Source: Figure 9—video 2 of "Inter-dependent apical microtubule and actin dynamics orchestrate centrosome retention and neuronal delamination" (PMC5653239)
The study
The authors film living slices of chick embryo spinal cord (neural tube) and test what microtubules, actin and the centrosome do when newborn neurons detach from the apical (ventricular) surface.

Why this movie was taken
It is the centrosome-disruption experiment. Cells were electroporated with PACT-KillerRed (red, a phototoxic protein targeted to the centrosome), GFP-GPI (green, cell membrane) and pCIG-Neurog2 (green, nucleus; drives neuronal differentiation). Green light, 15 min in total per slice, was used to inactivate centrosomal proteins (CALI, chromophore-assisted light inactivation). The matching control used PACT-TagRFP. Single panel; frames are maximum intensity projections of deconvolved wide-field stacks, one every 10 min. The opening frame is labelled CALI, with white arrows that, by the related figure legend, mark apical tips of cells subjected to CALI; the apical side is therefore at the right. A clock in minutes is printed and reads 530 min in the last frame. Scale not stated for the movie.

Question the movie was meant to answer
After centrosome irradiation, what do cells poised to differentiate do at the apical surface: do their tips stay in place or withdraw?

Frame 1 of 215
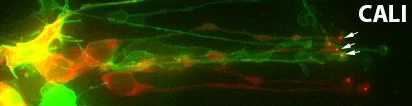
These are cells of the chick neural tube wall, stretched from cell bodies on the basal side to thin processes that reach the ventricular surface. In this epithelium, cadherin-based adherens junctions and a cortical actin ring hold each apical endfoot in place, and the centrosome docks at the tip, anchoring microtubules and the base of the primary cilium. Neurog2 pushes cells to become neurons. Earlier work shows that such newborn neurons constrict and cut off their apical tip (apical abscission), then withdraw [PMC7892903]. PACT-KillerRed places a generator of reactive oxygen at the centrosome, so green light damages nearby proteins and tests whether release needs an intact centrosome.

The targeted cells are still attached: PACT-KillerRed forms compact spots at the three arrowed tips, so their centrosomes remain apical, and GFP-GPI outlines slender processes leading back from that region. One membrane-labelled process runs past these tips and ends in a bulb well beyond them, with no KillerRed spot inside. This protrusion, probably luminal, exists while KillerRed is still bright, so it is not a product of the insult. Two more apical spots top processes with little GFP, so these cells may carry little Neurog2. On the basal side, a very bright cell with several short protrusions is probably already differentiating. KillerRed also fills cell bodies, so damage may not be purely centrosomal. The spots show where the protein sits, not whether the centrosome still works.

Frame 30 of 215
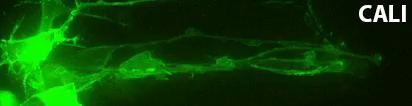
The cells are being irradiated and are still tethered apically. GFP-GPI outlines processes converging on the apical region, and the clearest endfoot among them, close to the lowest arrowed site, stays put. So the light has caused no immediate collapse of this attachment, as expected if junctions and cortical actin still hold it. The bulb beyond the tips also stays on its stalk.

PACT-KillerRed has faded from centrosomes and cell bodies alike. The apical spots first drop to about a quarter of their brightness and then vanish, which is bleaching rather than a channel switched off. KillerRed is known to bleach as it produces superoxide [PMC4686120], so the dose was delivered. However, PACT-TagRFP in the matched control also disappears under the light, so bleaching by itself does not prove damage, and loss of the spots does not prove that the centrosomes disassembled. The cells with little GFP have dropped out of view and cannot be scored as withdrawn.

The cells look alive: membrane swellings along the processes change shape and shift slightly basally, and the bright basal cell keeps remodelling its fine protrusions, so its actin is probably still dynamic.

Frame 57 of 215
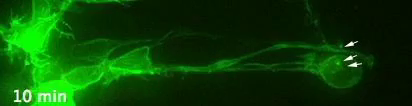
The arrowed tips are still at the apical side 10 min into the post-CALI clock, and GFP-GPI processes still reach them, so irradiation has not triggered rapid withdrawal.

The main change is at the apical end, where a large membrane-outlined body appears around the lower tips before time zero, then rounds from an oval to a near sphere. Its size and thin trailing process fit a progenitor rounding for mitosis, which in this epithelium happens apically. However, I cannot follow a cell body arriving there, so light-damaged endfoot swelling is also possible. Separation into daughters would favour mitosis; persistence or rupture would favour damage.

The bulb beyond the surface stays on its process but has drawn slightly closer to the endfeet than during irradiation. This protrusion is slowly shortening, not growing out.

The slender outlying process fades, perhaps leaving focus, and cannot be scored as retracting. The bright basal cell still reshapes its protrusions, so its motility survives.

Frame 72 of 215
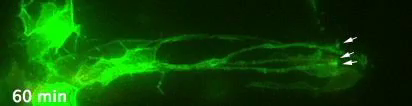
The arrowed cells keep their apical attachment through the first hour: all three tips stay at the ventricular side and membrane-labelled processes still run to them. A centrosome insult followed by fast withdrawal is not what these cells do, though normal abscission may take longer than this.

The rounded apical body most likely divided. By 20 min it has given way to a smaller round cell beside a separate membrane-bound compartment, and from 30 min the round cell elongates, trailing a process basally. Rounding, separation and re-elongation favour mitosis over endfoot swelling, although cleavage fell between time points and chromosomes are not resolved. If so, the neighbouring endfeet held while a cell divided against them.

Faint PACT-KillerRed-like signal returns near the lower two tips, so that channel is evidently still displayed; newly made protein or autofluorescence could explain it.

Basally, the cell bodies on these processes brighten and extend filopodia, and the very bright cell shifts and reshapes, so actin-driven motility persists despite irradiation.

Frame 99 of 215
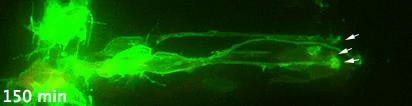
The arrowed cells remain tethered 150 min after CALI: processes still lead to the apical sites, with no sustained basal movement of an endfoot. Apical attachment therefore outlasts the insult, although normal abscission can take hours: in the matched PACT-TagRFP control the tips are also still in place at this time.

The lower endfoot brightens in GFP-GPI steadily through the interval, by about 15%. The cells as a whole brighten by about as much, so this may be accumulating reporter rather than membrane gathered at that tip; constriction is not resolved. A second membrane cluster brightens slightly basal to the tips. It could belong to a daughter of the presumed division or be an unmarked endfoot pulling back, so I would not score it as withdrawal. The dim daughter profiles fade, though one still lies beside the lower endfoot. The bulb beyond the surface persists, and the middle process heads toward it.

PACT-KillerRed-like signal stays faintly present near the lower tips and climbs clearly in some basal somata, probably as new protein is made. At the tips it is diffuse, so centrosome position cannot be followed.

Basally, the cell bodies spread a veil with filopodia along the upper process between 70 and 100 min, then gather it in. Actin-based motility thus continues while the apical ends hold, arguing against general paralysis.

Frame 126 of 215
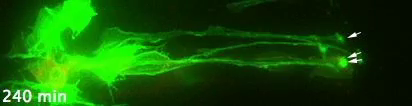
The arrowed cells are still tethered four hours after CALI: membrane-labelled processes run to the apical sites, and no endfoot makes a sustained basal retreat. The middle and lower arrows now converge on one bright patch, so those two tips can no longer be scored separately. Their adhesion evidently still holds, but this is not yet a delay, because tips in the matched PACT-TagRFP control are also still at the surface at 240 min.

The lower endfoot is remodelling in place. Its GFP-GPI-rich tip narrows from a broad patch to a compact bright spot by 240 min, consistent with apical constriction or membrane folding, but no severed tip is seen. The cluster just basal to the tips keeps its place, which weakens my suggestion that it might be an endfoot pulling back. The bulb beyond the surface is still there, though it reaches only about half as far past the endfoot as it did at the start, so this protrusion has shortened.

The lower process bows between 160 and 210 min, then straightens with its tip held. A dim, rounded profile beside the bend suggests that a neighbouring cell body pushed it aside, as happens in this crowded epithelium, although slackening and retightening is possible.

Basally, the cell bodies repeatedly spread veils and filopodia, and the very bright cell elongates and bends, so motility continues there.

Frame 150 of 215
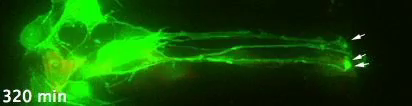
The arrowed cells are still holding on at 320 min: membrane-labelled processes reach the apical sites, and no endfoot withdraws. The lower endfoot, which now bears two of the arrows, is remodelling without releasing. Its compact GFP-GPI spot spreads along the ventricular surface from about 290 min and is wedge-shaped by 320 min, so the narrowing I linked to constriction was not a steady march to abscission. The bulb beyond the surface persists at an unchanged distance.

The membrane cluster just basal to the tips drifts slightly apically, then disperses by 320 min, leaving its process running toward the surface. That is further evidence against a retracting endfoot. The same process buckles into waves at 250 min and straightens by 260 min. Its tension probably varies, or neighbours push on it, while its apical end stays fixed.

Basally, the cell bodies' veil gathers into a dense front that advances apically along the processes, bearing filopodia, so these somata are moving or reshaping rather than dragging their tips away. In the matched PACT-TagRFP control, membrane beads have separated from one tip by about 260 min and a second tip is pinching by 310-320 min. Continued attachment here therefore begins to look like impaired release, though one control field cannot establish it.

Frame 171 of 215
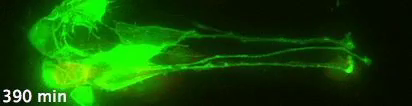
None of the arrowed cells pulls its process back by 390 min. The bulb beyond the apical surface, present since the first frame, brightens and its tether becomes clear: a thin thread links it to the apical end by 370 min, and the middle process runs straight through to it. Its distance past the endfoot has not changed during this interval, so the cell is not pushing its tip out; it is keeping an old protrusion that has become easier to see. It could be a long luminal protrusion, a type known on chick endfeet [PMC8995095], or membrane only partly shed and still on its tether. The continuous process argues against completed abscission.

The lower endfoot stays bright, spread along the surface and then curved like a cup, and the upper tip holds. By this time in the matched PACT-TagRFP control, one process has left a membrane bead at the surface and is withdrawing with its centrosome signal at the tip. No such bead and retreat appear here.

Basally, the soma's filopodial front draws back after 330 min while a thin veil spreads along the upper process and tapers into it, so somata still remodel independently of their tips. No distinct compact PACT-KillerRed spot returns to report centrosome position, although somata have regained signal.

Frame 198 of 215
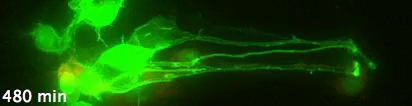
The arrowed cells remain attached 480 min after CALI: none of the tips retreats basally, and membrane-labelled processes still reach the apical region. The lower process is fainter near its end, so it may be thinning or leaving focus, but its GFP-GPI-rich endfoot stays spread along the surface.

The bulb beyond the surface neither breaks free nor is reeled in over 90 min, so it is a stable tethered protrusion rather than a completed abscission. Its thread now meets both the upper and middle processes at the apical end, so which cell it belongs to is uncertain.

A dim rounded profile becomes clearer beside the lower endfoot from about 460 min. It has a GFP-positive core with a PACT-KillerRed-like rim, so it is probably another transfected cell's body, its Neurog2-reporter nucleus ringed by cytoplasm, rather than debris. That it lies apically may mean it is near mitosis, but no division shows.

Basally, filopodia bridging the gap between somata retract by about 450 min, leaving a small round cell joined to the very bright cell by a curved process. The veil on the upper process shrinks, then re-expands. Cell-body motility thus continues without apical release.

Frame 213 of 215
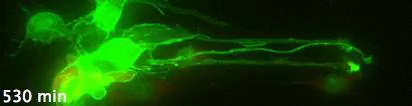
The arrowed cells end the movie still attached: nearly nine hours after CALI, membrane-labelled processes reach the apical sites and none has withdrawn. In the matched PACT-TagRFP control one process has shed its tip and retracted far from the surface by 480 min, while another still reaches it on a beaded thread. The contrast fits a centrosome requirement for release, but it rests on a few cells, and no PACT-KillerRed spot reports the centrosome's state here.

The lower endfoot draws its GFP-GPI-rich membrane from a strip along the surface into a compact wedge by 520-530 min, probably another round of remodelling, since earlier compaction reversed. The bulb beyond the surface stays tethered by a curved thread. The middle process turns wavy near its apical end, so its tension has probably dropped without release.

The dim cell body beside the lower endfoot moves basally by about one nuclear diameter in 50 min and shows a slender process leading basally, while the endfoot next to it stays put. This is probably a neighbouring cell's nucleus leaving the apical surface. The slice still supports cell-body movement there, and the body does not divide.

Basally, the small round cell becomes angular, then rounds again and extends fine filopodia. Rounded bulges appear on the lower somata by 530 min, possibly blebs from late stress, though their neighbours remain motile.

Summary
In the neural tube, newborn neurons are tethered to the ventricular surface by apical endfeet, where junctions, cortical actin and the centrosome meet. Neurog2 drives cells toward differentiation, which from earlier work ends in constriction, abscission and withdrawal [PMC7892903]. Here PACT-KillerRed marked centrosomes at the three arrowed tips before CALI, then bleached during irradiation; it partly recovered in somata but never as a distinct compact apical spot. At 10 min a large rounded body occupied the apical surface. By 20-30 min it had given way to smaller, elongating profiles, probably after mitosis. The processes stayed apical throughout. The lower endfoot concentrated GFP-GPI-labelled membrane into a compact spot by 240 min, spread along the surface by 320-390 min, and compacted again by 530 min. A tethered bulb lay beyond the surface from the first frame to the last; its reach past the endfoot halved by 240 min, then held. Basally, somata kept spreading veils and filopodia, so actin-based motility continued. Rounded bulges on some somata at 530 min may reflect late stress.

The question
The tips stay in place. Processes reach the arrowed sites at 10 and 240 min (frames 57 and 126), and apical attachments remain at 390 and 530 min (frames 171 and 213). The middle and lower tips merge into one bright patch by 240 min and the arrows go after 360 min, so late scoring relies on position and continuity. None retreats basally. In the matched PACT-TagRFP control, tips are still attached at 240 min. Beads then separate from one tip by about 260 min, and another is shed by about 340 min, its process withdrawing with the centrosome signal at its end. Control processes are not uniform: one still reaches the surface at 480 min. The comparison fits a centrosome requirement for withdrawal. It does not prove one: few cells are seen, these cells might not have been due to leave, and oxidative damage might have spread, since KillerRed also filled somata. Loss of the KillerRed spots is no readout of damage, because TagRFP bleaches too.

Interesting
1. The lower endfoot compacts and re-spreads without release (240, 390, 530 min). This could be repeated, failed constriction or simply membrane folding, and two tips may share the patch. The shape change is clear; the cause is not. Imaging actin, myosin and N-cadherin in CALI and control cells would separate these.

2. The bulb beyond the apical surface is present before KillerRed bleaches, so irradiation did not create it. It could be a long luminal protrusion, a ciliary structure or incompletely shed membrane; one control tip also carries membrane beads on a thread after about 260 min. Whether CALI stops a shedding already begun is the open question. Arl13b and ZO-1 markers, with counts in controls, would test this.

3. Neighbouring endfeet held while a cell apparently divided against them (10-30 min), and another cell body moved basally beside the lower endfoot late on (480-530 min). Junctions may withstand mitotic rounding even after CALI, and nuclear movement appears to continue. Division is probable, but no chromosomes were seen; H2B imaging would settle it, and laser ablation of junctions would test their role.

